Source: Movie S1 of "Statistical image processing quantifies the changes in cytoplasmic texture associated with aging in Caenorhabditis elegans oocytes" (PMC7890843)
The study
The authors image oocytes inside living C. elegans hermaphrodites of different adult ages and use image analysis to ask whether oocyte appearance can be measured objectively. In the hermaphrodite, oocytes move into the spermatheca, where stored sperm fertilize them; eggs then pass into the uterus and are laid through the vulva.

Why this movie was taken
It is the 1-day-old adult in a set of three movies of 1-, 2- and 3-day-old adults. Filming began at the start of fertilization. The strain is presumably wild-type Bristol N2, the only one listed. Nomarski DIC, single grey panel, no stain or fluorescent marker; grey levels show optical phase gradients, with a shadow-cast look. In DIC, an oocyte nucleus appears as a smooth round region in rougher cytoplasm. 40×/0.75 objective, one frame per 60 s, printed clock 0 to 400 min. Captured at 0.16 µm per pixel, but this file may be resized; no scale bar.

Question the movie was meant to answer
What happens to oocytes and any resulting embryos in an adult of this age over the filmed period?

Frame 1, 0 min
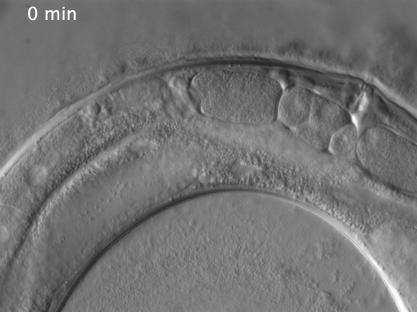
The system is the assembly line of the hermaphrodite gonad. Oocytes grow in single file, arrested in meiotic prophase, until sperm-derived major sperm protein triggers maturation of the one nearest the spermatheca. Its nuclear envelope then breaks down, contracting sheath cells push it into the spermatheca, and a sperm fertilizes it. The zygote finishes meiosis, builds an eggshell and passes into the uterus, where it divides until it is laid. In other work, young adults with ample sperm ovulate roughly every 20–25 min per arm. The movie asks whether a 1-day adult sustains this sequence, and how its embryos fare.

The line is already running. The proximal arm holds queued oocytes, and the smooth round nuclei in those farther back suggest they are still arrested. Ahead of them lies a folded tissue, probably the empty spermatheca, and beyond it a large, uniformly granular cell with a crisp edge and no visible nucleus. It is probably a young zygote already in the uterus, although an egg only just released would look similar. Beside it, an embryo has cleaved into about four cells, so an earlier fertilization succeeded. The bright cleft in the outer body wall is probably the vulva, and the uncleaved egg beyond it may come from the other arm. So few embryos in the uterus fit an animal that has only just become fertile.

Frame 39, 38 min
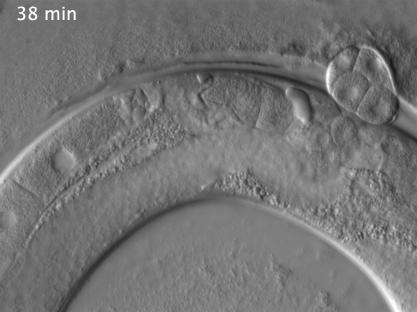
The uterus is now laying eggs as its embryos continue to cleave. The egg beyond the vulva was uncleaved at first and had two cells by 13 min. It is still inside at 27 min, outside the body wall at 28 min, and shows four cells within a smooth, rounded outline a minute later. That egg vanishes from its place in the uterus while the older embryo remains, so it is almost certainly the one laid. Vulval and uterine muscles probably expelled it, quickly as they normally do. In other work, wild-type embryos reach roughly the 30-cell stage on average before laying [PMC10987095], so this is early, perhaps because of mounting.

The large granular cell shows a small, round, probable pronucleus at its vulval end by 13 min, and a partition crosses it at 31–32 min: fertilization worked, and first cleavage followed in the uterus. Ovulation of this egg therefore preceded filming.

The leading visible oocyte keeps its nucleus, and no new ovulation appears in 38 min, slower than the typical rate.

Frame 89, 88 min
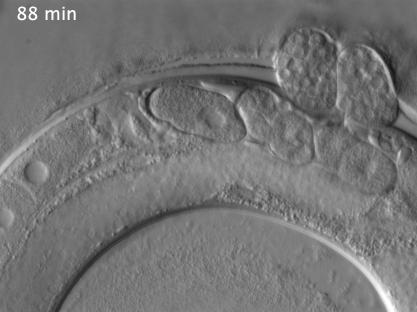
The gonad has ovulated again. The leading oocyte keeps its nucleus at 38 min, loses it as it pushes into the spermatheca at about 40–41 min, and reaches the uterus by about 48–49 min, with the spermatheca refolding behind it and the next nucleated oocyte moving up. At 81–85 min two round clear regions, probably the maternal and sperm pronuclei, lie near opposite ends of the egg. By 88 min they have drawn together toward its vulval end, so fertilization very likely succeeded. The previous ovulation came before filming, so the gap exceeds 41 min, slow for a young adult. The new leading oocyte keeps its nucleus.

The earlier zygote reaches about four cells by 55 min. The oldest embryo, now many-celled, waits just beneath the vulva until 85 min, overlapping the first-laid egg in this view. It is outside by 86 min, so expulsion took a minute or less, as normal vulval contraction would do. An early embryo of about two cells, probably from the other arm, slides into the vacated uterus. The first-laid egg keeps cleaving outside: its eggshell makes it self-sufficient.

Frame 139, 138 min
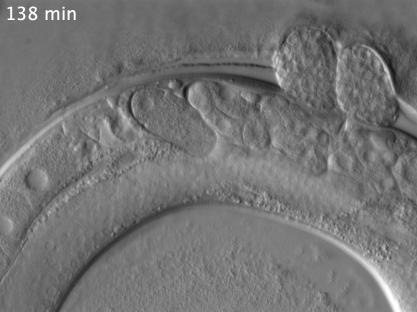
Fertilization and ovulation both continue, but slowly. The newest zygote has divided by 95–96 min into a larger cell on the spermathecal side and a smaller one toward the vulva, confirming that fertilization worked. The unequal cut is what PAR polarity produces: the sperm normally marks the posterior at the end that enters the spermatheca first, so the smaller cell is probably P1. This embryo has about four cells by 131 min.

Meanwhile the leading oocyte matures and ovulates. Its nucleus is still sharp at 101 min. At 102 min the cell pushes into the spermatheca with the nucleus still visible, which fades over the next few minutes. By 109–111 min it has been released into the uterus, and the next nucleated oocyte moves up. At 138 min a faint round region at its spermathecal end is probably the maternal pronucleus. About 61 min separate this entry into the spermatheca from the last one, so the arm is releasing roughly one egg an hour.

No egg is laid in this interval, so embryos crowd the uterus as they keep cleaving. The two laid eggs stay pressed at the vulva, their cells becoming smaller.

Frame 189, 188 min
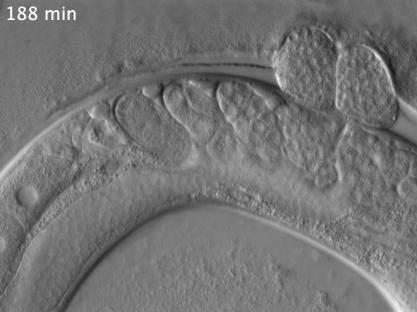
The ovulation–fertilization cycle completes another turn. In the zygote ovulated around 102 min, the round maternal pronucleus leaves the spermathecal end and reaches mid-cell at 140–142 min. By 143–146 min only smooth patches remain nearer the vulval side, probably the joined pronuclei and then the first spindle. A boundary forms at 151–152 min and leaves two unequal cells, the larger on the spermathecal side. That repeats the previous embryo's axis and fits sperm entry at the leading end setting the posterior. About four cells are visible by 171 min, so development runs at a near-normal pace; the slow step lies upstream, in oocyte maturation or ovulation.

The leading oocyte keeps its nucleus until about 165 min and is entering the spermatheca at 166 min. By 173–174 min the egg is in the uterus, and the next nucleated oocyte has moved up. Transit takes about 7 min, whereas the gap since the last ovulation is about 64 min, long but steady. Mounting or reduced feeding may be limiting the pace; the frames cannot tell. No pronuclei are clear in the new egg yet, so its fertilization is unproven.

Still no egg is laid, and the incoming egg packs the dividing embryos more tightly toward the vulva.

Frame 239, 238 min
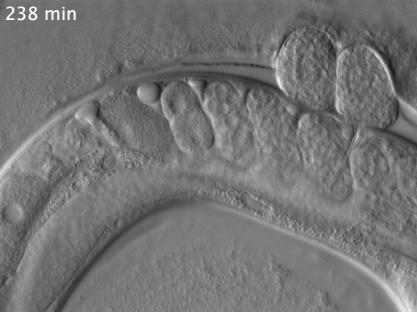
The line completes another turn, keeping its roughly hourly ovulation rhythm. The egg ovulated around 171 min has now proved fertilized. A line crosses it at 205 min but is gone by 213 min, which fits a pseudocleavage furrow that ingressed and relaxed, although a shift in focal plane could hide a boundary. By 221 min it is two cells, the smaller toward the vulva, repeating the earlier axis. At 238 min it is waisted, perhaps as the second divisions begin or because its neighbours squeeze it.

The leading oocyte keeps a sharp nucleus until 221 min. At 230 min that nucleus is faint, probably caught during envelope breakdown. By 238 min a nucleus-free egg lies just past the refolded spermatheca, and the next nucleated oocyte has advanced. Passage through the spermatheca is therefore quick, and the long wait precedes maturation. The new egg still lacks a crisp outline, so its eggshell is probably unfinished and its fertilization unproven.

No egg is laid. The newcomer displaces the older embryos toward the vulva, and the uterus keeps filling.

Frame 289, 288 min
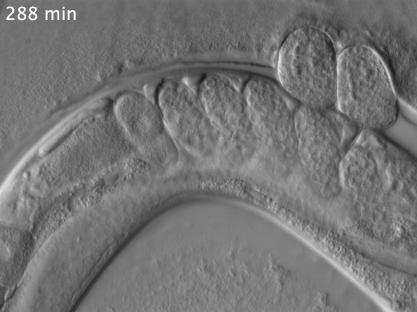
Fertilization of the egg ovulated just before 238 min is now confirmed. Its outline sharpens by 246–255 min, consistent with a completed eggshell. At 261–263 min two round clear regions sit at opposite ends, the expected starting positions of the maternal and sperm pronuclei. The one near the spermatheca, probably maternal, enlarges and moves inward by 267–269 min. Both are no longer evident at 271 min, probably because they have met and entered mitosis. At 279–280 min a straight boundary separates a larger cell from a smaller one at the deep end, away from the body wall beside the vulva, again fitting PAR-driven asymmetry. Release to first cleavage thus took about 42 min, near normal.

The preceding embryo shows only two profiles in this plane at 246 min and about four cells by 263 min; some of its cells may have lain out of focus earlier.

The leading oocyte keeps its nucleus until 281 min and pushes into the spermatheca at 282 min. By 288 min a long, nucleus-free cell stretches the spermatheca, while a nucleated oocyte waits behind. The roughly 52-min gap keeps the slow rhythm without clear decline, so sperm signalling is probably still adequate. No egg is laid; uterine retention continues.

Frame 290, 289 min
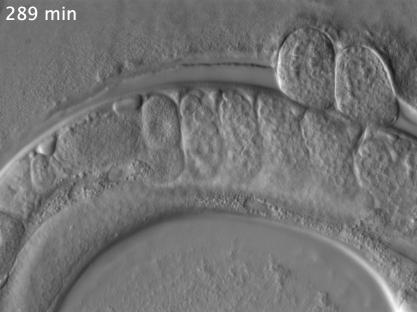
The worm flexes within this minute as the newest egg probably leaves the spermatheca. The body curves more evenly and its wall pulls away from the slide-side edge near the laid eggs, which hardly move. Body-wall muscle is therefore the likely driver, so the animal is alive and not fully immobilized. The retained embryos shift together toward the vulva, pressed more upright and closer, but none is laid. Such bending may also squeeze the uterus without opening the vulva.

The nucleus-free egg shortens from a long, stretched form to a plumper one against the two-cell embryo, and a small, rounded compartment now lies behind its trailing end. That fits the spermatheca contracting and refolding as the egg passes into the uterus, though bending could contribute to the shape change. Its outline is still not crisp and no pronuclei are visible, so fertilization is unproven. The two-cell embryo keeps its partition through the squeeze, showing no sign of damage.

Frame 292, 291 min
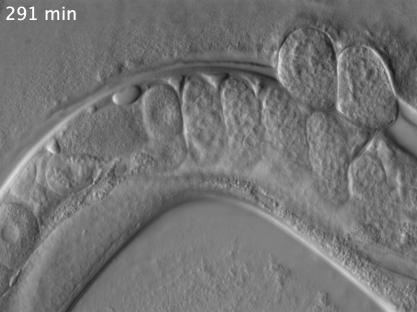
The spermatheca finishes recoiling behind the egg it has just released. The small compartment at the egg's trailing end widens by 290 min, and by 291 min it is a longer, folded sac tucked beside that egg. This fits its actomyosin-rich wall closing and refolding after exit. The fine granules inside are probably stored sperm pushed back into place, as happens after ovulation in other work, though wall folds could look similar. The egg therefore now lies in the uterus, still without a crisp outline or pronuclei.

Behind the spermatheca, the next oocyte comes into view with an intact round nucleus, so it has not visibly begun maturation. The bending body may account for part of its advance.

The worm's bend sharpens, pressing its outer wall back toward the slide-side edge. The retained embryos tilt and repack, and the tissue beneath the vulva is drawn into a peak, perhaps by muscle pull or by the bend itself. No egg is laid.

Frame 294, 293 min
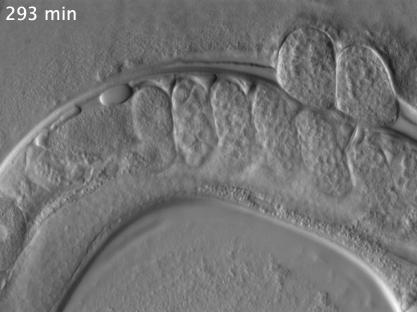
The worm changes its bend, and the reproductive tract is carried along with it. Little moves for the first minute. By 293 min, the queued oocyte, spermatheca and retained embryos have slid together away from the vulva, partly undoing the earlier crowding, while the laid eggs barely move. The shared movement points to body-wall muscle rather than ovulation or egg-laying. The peak beneath the vulva flattens too, so it was probably a transient pull, and no egg is laid.

Smooth pockets along the newest egg's outer side lengthen, and a new slender one appears, probably fluid squeezed between soft tissues. The egg keeps a soft outline with no clear pronuclei, so its fertilization remains unproven. The spermathecal sac stays behind it, though its folds are less distinct.

The neighbouring two-cell embryo's round nucleus becomes less distinct. It may be approaching its second division, about 13 min after the first was seen, but the shift could also have changed the focal plane. The next oocyte keeps its nucleus.

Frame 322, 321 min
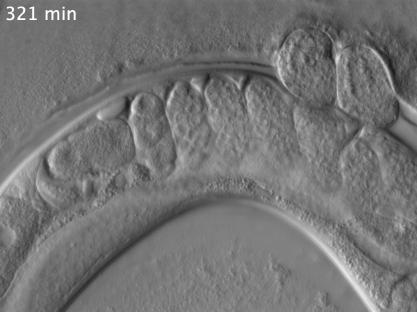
The newest egg seals itself off as its neighbour keeps cleaving. Released around 289 min, the egg has a soft edge at 293 min that turns crisp by 302 min and stands clear of the spermatheca, consistent with a finished eggshell. From about 314 min, while the worm is nearly still, its edge becomes notched. By 317–321 min a round, smooth region lies at the spermathecal end, and at 320 min a line crosses the cell between facing notches. This fits cortical ruffling and a pseudocleavage furrow with the maternal pronucleus in place, so fertilization is very likely, though cleavage has still to prove it.

The neighbouring embryo's larger cell, probably AB, pinches apart at 295–297 min, leaving a small round cell at the outer end. That is about 17 min after first cleavage, near normal. The waist smooths by 302 min and boundaries are hard to see in this plane until 312 min, with round nuclei showing toward the two ends. At least four cells are distinct by 317 min.

The next oocyte keeps its nucleus, as expected with roughly hourly ovulation. The body bends more tightly, and the embryo beneath the vulva is squeezed into a wedge pointing toward it, but no egg is laid.

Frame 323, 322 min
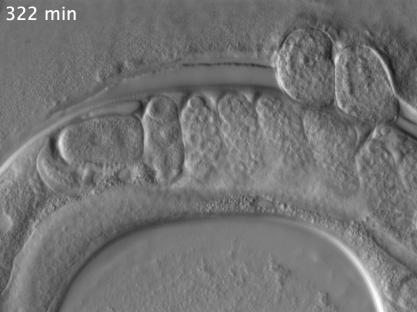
The worm flexes again within this minute, probably through body-wall muscle, and carries the reproductive tract with it. The tight arch flattens into a broader one, and the body pulls away from the groove it had occupied, while the laid eggs barely move. The retained embryos slide together toward the vulva. The one beneath it loses its sharp wedge and becomes rounder at that end, so the wedge was probably a passive squeeze; again no egg is laid.

The newest egg changes from a tilted, notched cell with a clear region at its spermathecal end to a smooth, rounded block with a crisp edge. The notches had built up over several minutes while the body was nearly still, so they were probably cortical ruffling and a pseudocleavage furrow that now relaxes. The flex or a tilt in focus may make the change look abrupt. The clear region leaves the spermathecal end, as a maternal pronucleus moving inward would. Fertilization is very likely but not yet proven. The fluid pocket beside the egg is drawn out long and thin.

The neighbouring embryo now shows a distinct rounded cell at its outer end, supporting several cells. The next oocyte keeps its nucleus.

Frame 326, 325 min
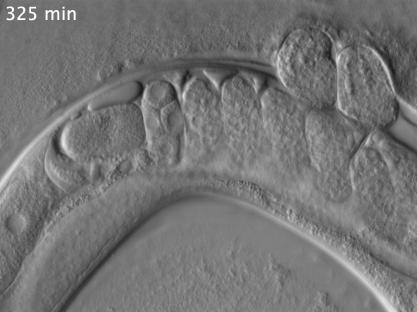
The worm curls into a tighter arch within three minutes, probably through body-wall muscle, and its tissues settle back into the groove they had left. The oocyte, spermatheca and newest egg move together, bringing the oocyte's round nucleus fully into view. Because its distance from the spermatheca hardly changes, this is body movement, not ovulation, and the intact nucleus indicates that its envelope has not yet broken down. The laid eggs stay put and no egg is laid.

The bend also redistributes uterine fluid. Wedge-shaped spaces widen between the embryos' outer tips, and the slender pocket beside the newest egg becomes shorter and plumper. The eggs keep separate, rounded outlines, as expected if their shells resist the squeeze.

The newest egg shows a faint smooth patch from mid-cell toward its vulval side at 323–325 min, about 35 min after release, and its edge stays even. Joined pronuclei would lie there, but the patch is too weak to be sure, and no furrow is present. Its neighbour shows a rounded outer cell and Y-shaped contacts by 325 min, in keeping with an embryo of four or more cells.

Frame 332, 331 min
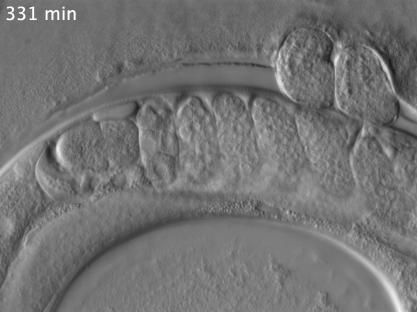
The newest egg is probably starting its first cleavage, the best evidence yet that it was fertilized. It is evenly granular through 330 min apart from a faint smoother patch near its middle at 326 min, perhaps the pronuclei or spindle region. By 331 min, facing notches cut into its outer and inner sides, with a line running in from the outer one. An actomyosin ring tightening between separating chromosomes would do this, and about 42 min after release is near-normal timing for it. The furrow sits slightly toward the vulva, so the smaller cell would again lie on that side. Pseudocleavage is less likely this late, but the worm also flexes away from its groove between 330 and 331 min, so a squeeze could add to the notches; a lasting partition would settle it.

The neighbouring embryo's outer cell loses its distinct outline, while a rounded cell appears at its deep end by 330–331 min, from continued division or a changed focal plane. The next oocyte's nucleus is now faint near the edge of view, so maturation cannot be judged. No egg is laid.

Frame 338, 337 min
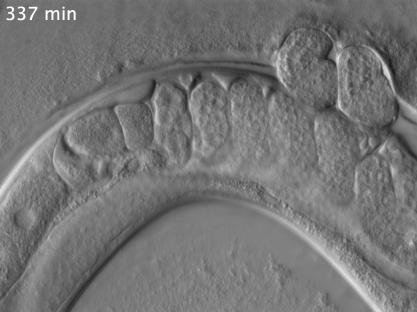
The newest egg completes its first cleavage, settling the fertilization question. The notches of 331 min become a continuous boundary by 332 min, and this stays sharp through 337 min as the worm bends and relaxes. A persistent membrane rules out a passing squeeze or relaxed pseudocleavage furrow. The larger cell lies on the spermathecal side, so it is probably AB and the smaller one P1, repeating the PAR-dependent axis. Roughly 43 min from release to cleavage is near normal.

The larger cell's spermathecal end looks less full by 336–337 min, perhaps from rounding within the shell or a tilt out of focus.

The next oocyte swings fully into view with a clear round nucleus, so its envelope is intact about 48 min after the last ovulation. That nucleus sits well back from the spermatheca, as it does before maturation in other work, but no breakdown is visible.

One laid embryo's side notch looks deeper, possibly early body shaping. No egg is laid.

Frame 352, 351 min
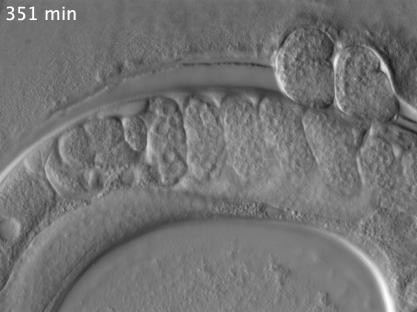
The newest embryo enters its second round of cleavage, as a normally fertilized egg should. Its larger cell, probably AB, shows a round nucleus by 339 min that is clearest at 342 min and gone from view by 346 min, consistent with envelope breakdown at mitosis. At 347–348 min it pinches off a round daughter at the spermathecal end, about 16–17 min after first cleavage, near-normal timing. By 350–351 min four profiles are visible, including a small oval cell beside the neighbouring embryo, so P1 has probably divided within a few minutes of AB. The body flexes as this happens, so which profile is which cell remains provisional.

The neighbouring embryo shows several round nuclei and cell outlines as it keeps cleaving. The next oocyte still has a sharp nucleus about 62 min after the last egg was released.

By 351 min the notch in the second-laid embryo, the older of the two, is fainter than at 337–342 min, while the first-laid embryo's has become clearer. An inward fold on one side is what the comma stage of elongation looks like, and the older embryo showing it first fits, though tilt or focus could change its depth. No egg is laid.

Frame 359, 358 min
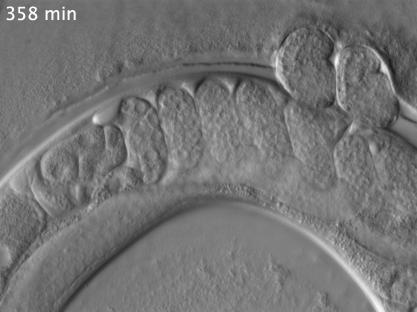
The newest embryo is moving from mitosis back into interphase with about four cells. Round, smooth nuclei reappear in its spermathecal half by 353–354 min, and at 356–357 min at least two lie in separate cells, as expected when envelopes re-form around AB's daughters. The small oval cell beside the neighbouring embryo stays sharp through 355 min, then its edges merge with adjoining profiles as the body bends. Four profiles remain countable at 357–358 min, so P1 has probably divided too.

The older neighbour shows many small nuclei, fitting cleavage without growth.

The queued oocyte slides partly out of view, but a smooth nuclear edge remains at 358 min. About 69 min after the last egg was released, this is the longest wait so far, perhaps a modest slowing of maturation.

The worm flexes back and forth, ending in a tighter arch that carries the tract away from the vulva and rounds up the fluid pocket. No egg is laid.

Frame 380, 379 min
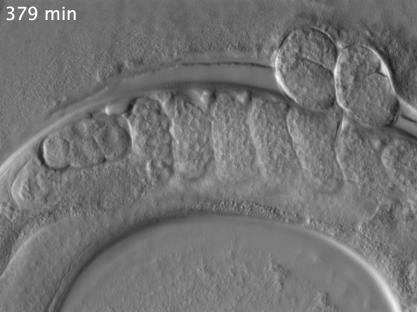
The gonad ovulates again, after its longest wait so far. The leading oocyte presses against the folded spermatheca at 362 min. One minute later the crescent-shaped sac has opened out and a plump, evenly granular cell with no visible nucleus sits against the embryo, so it has probably entered. It stays rounded there until about 369 min, slides into the uterus at 370–371 min, and the spermatheca is refolded behind it by 372 min. Transit therefore takes about 7–8 min. The gap since the previous entry is about 81 min, which suggests maturation is slowing; failing sperm signals, mounting stress or poor feeding could each contribute. The egg still has a soft outline and no clear pronuclei, so its fertilization is unproven.

The egg slides in on the deep side of the newest embryo, which is pressed toward the body wall yet keeps cleaving: about six profiles with angular contacts are visible at 365–366 min.

Both laid embryos develop internal clefts from their notches by 376–379 min. The second-laid, older one now shows a long line between two folded halves, strong evidence that its body is elongating and doubling back within the shell. No egg is laid.

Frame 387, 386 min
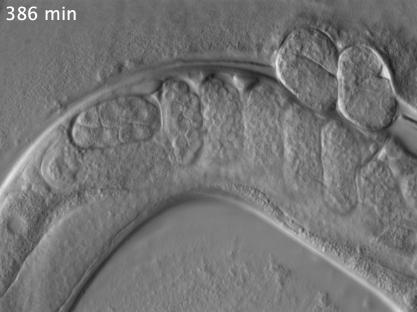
The newest embryo completes another round of cleavage, which shows that its rapid, nearly growth-free cell cycles continue despite the crowding. At 379 min it shows a few bulging cells. Round nuclei are visible at 381–382 min, and by 386 min straight boundaries divide it into at least six smaller cells, probably about eight. About 55 min after first cleavage, that is near-normal timing, allowing that focus affects the exact count.

The egg beneath it, released by 372 min, stays evenly granular. Its vulval end is more distinctly outlined by 384–385 min, perhaps as its shell forms, but no pronuclei are clear, so its fertilization remains unproven. Behind the folded spermatheca, the next oocyte's round nucleus comes into view, indicating that it has not begun envelope breakdown.

The older neighbour shows sharp, irregular contacts among its small cells from 384 min. It may be nearing gastrulation, but a changed focal plane is as likely. The laid embryos' clefts persist. The worm flexes into a tighter arch, and no egg is laid.

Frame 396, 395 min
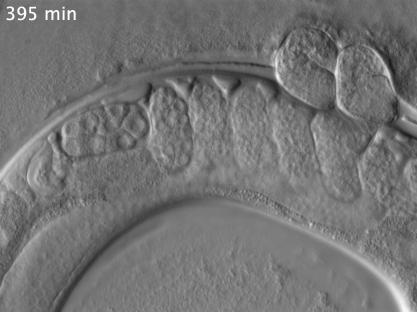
The newest embryo keeps cycling without growth. The straight contacts of 386 min give way to bulging profiles by 388–389 min, and several smooth, round nuclei are distinct by 390–392 min. By 395 min cells with clear nuclei meet at angular contacts near its vulval end. This fits an embryo of about eight cells or slightly more in interphase, though the worm's repeated flexing shifts the focus and makes a new division uncertain.

The egg beneath it is still evenly granular about 24 min after release. Pronuclei may simply be out of focus, so its fertilization remains unproven. Behind the folded spermatheca, the next oocyte keeps a nucleus through about 390 min, then slides partly out of view, so no maturation can be called.

In the second-laid embryo, the older of the two, the straight cleft between its folded halves becomes wavy and broken between 394 and 395 min. Continued body folding or early muscle twitching would fit its age, but rolling or focus could also do this. The embryo near the vulva broadens at its outer end as the body bends, but no egg is laid.

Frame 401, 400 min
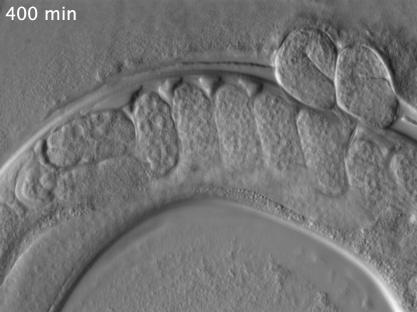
The newest embryo may be entering another round of mitosis. Its cells and round nuclei stay distinct through 398 min, then mostly fade by 400 min, as envelope breakdown in several cells would produce. Body movement also carries the tract away from the vulva, so a focus change is equally plausible. The egg beneath it has a clearer edge but remains evenly granular about 29 min after release, so its fertilization is still unproven at the end of filming.

In the second-laid embryo, the cleft straightens at 396 min, becomes irregular at 399 min and straightens again by 400 min, while its shell barely moves. This reversal favors early muscle twitching over steady folding. It suits an embryo that already had four cells at the start, so is probably nearly eight hours past fertilization, though rolling could contribute. The first-laid embryo, younger and less folded, shows a shorter cleft.

Over 400 min, this arm ovulates six more times, and the first five of those eggs cleave. Two eggs are laid, none after 86 min. Slow ovulation and egg retention therefore coexist with near-normal early development, possibly reflecting mounting or feeding conditions rather than poor oocytes.

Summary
The hermaphrodite gonad works as a production line: arrested oocytes queue, the leading one matures, passes through the spermatheca and is fertilized, and the zygote cleaves in the uterus. Over 400 min this arm ovulated six times, with oocytes entering the spermatheca at about 41, 102, 166, 230, 282 and 363 min and leaving it about 7–8 min later. Each time the leading oocyte lost its visible nucleus, the spermatheca refolded behind the egg, and the next nucleated oocyte moved up. Gaps ran about 61, 64, 64 and 52 min, then about 81 min.

The egg present at the start divided at 31–32 min. The first five new eggs divided at about 95, 152, 217, 279 and 332 min, each roughly 50 min after entering the spermatheca. The fifth had about four cells by 351 min and about eight by 386 min. The sixth was still uncleaved at 400 min.

Two eggs were laid, at about 28 and 86 min, each within a minute, then none, so the uterus filled with crowded, dividing embryos. The second-laid embryo, the older of the two, notched by about 337 min and was folded back on itself by 376–400 min; the first-laid one followed.

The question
The movie answers clearly for this one worm, but only partly for 1-day adults in general. Oocytes kept maturing, ovulating and being fertilized, and the embryos developed at a near-normal pace. Fertilization is shown by five first cleavages, most firmly at 331–337 min, and continued development by the body folding of the laid embryos.

The last egg's fate, exact cell counts and hatching remain unknown. Ovulation was slower than the 20–25 min reported elsewhere, possibly because of mounting or lack of food. The 2-day worm, filmed under the same conditions, begins with ovulations roughly 30 min apart and then slows to gaps of roughly 40–70 min. Slow ovulation is therefore not special to this animal, and time on the slide may contribute. One worm per age cannot reveal an age effect; that needs replicates.

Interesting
1. Maturation, rather than spermathecal transit, seems to set the pace. Oocytes kept their nuclei for nearly all of each wait, then passed through in 7–8 min. I am fairly confident of the pattern, not its cause. Comparing fed, freely moving and mounted worms, with MSP-response and MAPK reporters, would test sperm signalling against stress.

2. Egg-laying stopped after 86 min while embryos accumulated and the worm still flexed. Both earlier expulsions were fast, so the vulva could open. The circuit may later be inhibited, or mounting and the laid eggs pressed at the opening may block it. Retention is clear; the cause is a guess. Calcium imaging of HSN neurons and vulval muscles, or adding serotonin, would help separate these.

3. In all five zygotes the smaller first-cleavage cell lay away from the spermatheca (toward the vulva or, at 279 min, at the deep end), and in several a round clear region, probably the maternal pronucleus, first lay at the spermathecal end (81–85, 138–142, 261–269 and 317–321 min). Both are expected if sperm entered the leading end and set the posterior. I am moderately sure, because cell identity is unlabelled. Labelled sperm with PAR-2::GFP would test it.

